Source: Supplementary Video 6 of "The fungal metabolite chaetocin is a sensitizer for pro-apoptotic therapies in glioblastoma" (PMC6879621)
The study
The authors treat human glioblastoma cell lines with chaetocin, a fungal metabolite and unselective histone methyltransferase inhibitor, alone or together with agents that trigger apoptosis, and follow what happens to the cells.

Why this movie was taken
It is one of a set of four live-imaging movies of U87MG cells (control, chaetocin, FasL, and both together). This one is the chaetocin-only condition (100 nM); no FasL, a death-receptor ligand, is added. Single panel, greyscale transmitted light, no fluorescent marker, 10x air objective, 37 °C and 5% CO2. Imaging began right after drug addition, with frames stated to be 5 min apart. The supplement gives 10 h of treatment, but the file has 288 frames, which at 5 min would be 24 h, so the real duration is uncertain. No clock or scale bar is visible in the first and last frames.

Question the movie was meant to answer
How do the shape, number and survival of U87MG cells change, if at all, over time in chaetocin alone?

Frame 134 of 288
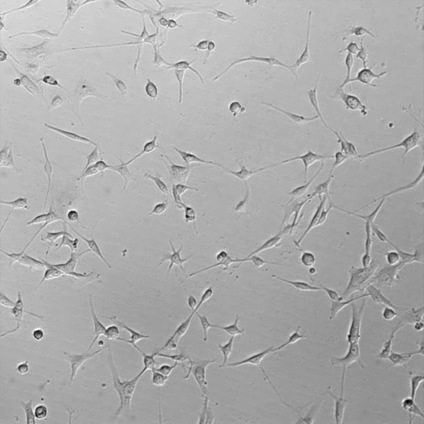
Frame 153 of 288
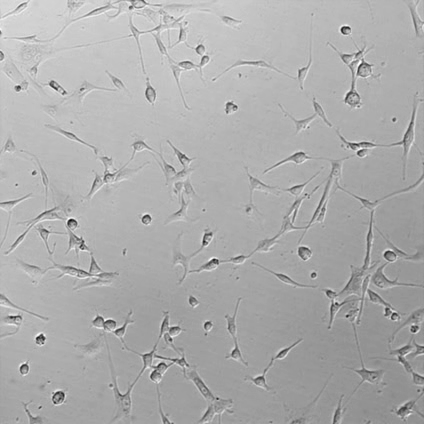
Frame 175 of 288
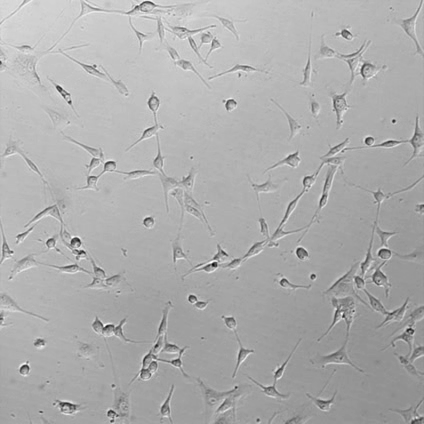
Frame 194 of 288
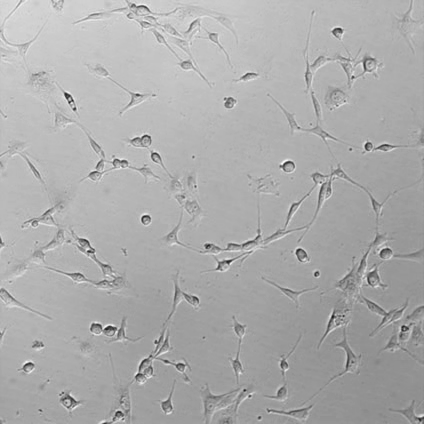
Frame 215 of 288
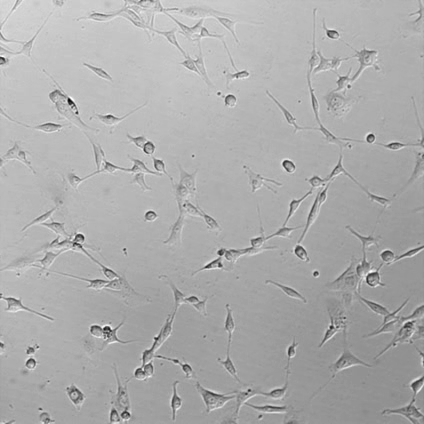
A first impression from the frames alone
Division becomes rare in the second half while some cells stay round and undivided for very long periods. Seen: most probable divisions recorded in the notes fall before about frame 127. Later there is one clear split (181-185) and one late, unequal one (272-273). Several smooth spheres, including two large ones at right, persist across many sampled frames without splitting. Known: chaetocin inhibits histone methyltransferases and causes G2/M arrest in some other cancer lines. Inference: a delayed defect in mitotic entry or exit could produce both features, and so could poor adhesion. The notes report long-lived spheres in the control too, but more late control divisions, so the division deficit is the stronger lead.

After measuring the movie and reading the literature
Late division drop unconfirmed; round cells not drug-specific
Glioblastoma cells in this chaetocin movie divide less in the second half than in its own control (2 against 13 divisions), but two other chaetocin/control pairs do not clearly repeat it, and long-lasting round cells also occur without the drug and often behave like poorly attached rather than dividing cells.

What could not be tested comes first: these are unlabelled cells, one field per condition, with no nuclear marker. Whether a round cell is mitotic, and whether chaetocin caused any difference, is inference.

Cells in chaetocin keep crawling and dividing through the first half of this movie. A detector for a sphere becoming a dumbbell, with shuffled unlabelled strips scored by eye, gave 11 divisions, nine up to frame 126 and two later. The later two are those the first reader named. The split at 181-182 is normal. The other cell was tracked round for about 53 frames, cleaved at 273, blebbed, and stayed as two unequal round bodies.

The matching control shows the opposite timing, 5 early and 13 late (p=0.008). That p is optimistic: the cut came from the same movie, and at frame 193 it becomes 0.11. The other pairs are 8/5 against 7/10 (p=0.46) and 5/4 against 7/3 (p=0.65, opposite direction). Pooling gives p=0.04, carried by the first pair and gone at frame 193 (p=0.25). One of three pairs is not a replicated effect.

The persistent round cells are real but occur in all three controls. Tracks of at least 60 frames number 19, 27 and 24 in chaetocin and 25, 34 and 9 in controls. In about 6 of the 10 longest real tracks in the main movie, and 6 of 10 in its control, the cell elongates or holds processes. This fits loose attachment in interphase better than mitotic arrest; the remaining tracks are unresolved.

Several results point the other way. Round detections per frame rise late in two of three chaetocin movies and fall in all three controls; the third pair has more long tracks with the drug; and Video 10 has a longer median pre-split rounding than its control (24 v 11 frames). In the main pair it does not (15 v 18.5), and rounding over 40 frames before a split was tracked in 3 chaetocin and 5 control events. A late, non-mitotic rounding effect therefore stays open, but one mitotic defect behind both features is not supported.

The source paper already reports the cell-cycle part: at this dose and 24 h, U87MG cells in G2/M rise from 20% to 29%, and Fig. 3 shows cell number slightly below control at the end in two of three series. Chaetocin is also reported to raise G2/M in colorectal cells and, with phospho-histone H3, in oesophageal cells. Only the timing would be new, and it needs replicate fields scored blind with a DNA marker. I rate it a weak lead on known ground.

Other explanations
A. Chance between single fields: probability 0.4 as the main cause of the division deficit. For: 2 of 3 pairs non-significant, post hoc cut. Against: p=0.008 in the own pair.
B. One mitotic-arrest defect producing both features: 0.07. For: the 270-273 cell, round about 53 frames with a faulty-looking split; Video 10 chaetocin has the longest median pre-split rounding (24 frames v 11 in Video 9 control). Against: main median 15 v 18.5 in its control, Video 14 16 v Video 13 14.5; pre-split rounding over 40 frames in 3 chaetocin events (53, 64, 53) and 5 control events (63, 52, 46, 62, 117). These tracks can merge with interphase rounding.
C. Detection bias: about 0.15. Splits hidden in late clumps, or set cut at rank 112; ranks 65-112 still gave 1-3 called candidates in every movie, so totals are lower bounds. Recall was not measured beyond the two named events.
D. Cell loss shrinking the pool: 0.1. Textured area, sampled at four times, 0.225, 0.278, 0.248, 0.259 in main v 0.204, 0.259, 0.262, 0.265 in control; a small late fall that fits a minor part. Cells were not counted.

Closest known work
Nearest: PMC6879621 (source; passages opened; figures): same cells and dose, G2/M rise at 24 h; no timing of divisions seen. PMC10333076 (passages opened): chaetocin raises G2/M and phospho-histone H3 in oesophageal cancer cells at 24 h, called mitotic arrest; different cells. PMC8578663 (passages opened): G2/M rise after 12 h in colorectal cancer cells. Abstracts only: PMC6813365 (G2/M arrest, gastric), PMC7311639 (G1 arrest, bladder cancer stem cells), PMC4182637 (rounding plus G2/M arrest in glioma cells with another drug, MAZ51). Left as new: only the timing of the division drop, which 1 of 3 pairs supports.

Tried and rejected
First event score ranked the known split 134th; replaced by a sustained before/after score, which ranked it 35th. Long round tracks as a drug marker: not consistent (19 v 25, 27 v 34, 24 v 9). Long pre-split rounding as drug-specific: 3 chaetocin v 5 control events over 40 frames. Frame-193 cut, suggested by the first unblinding, lost its contrast after the second pool (p=0.25). FasL and TRAIL movies not scored. Time given in frames because all six scored movies hold 288 frames while the stated durations differ.

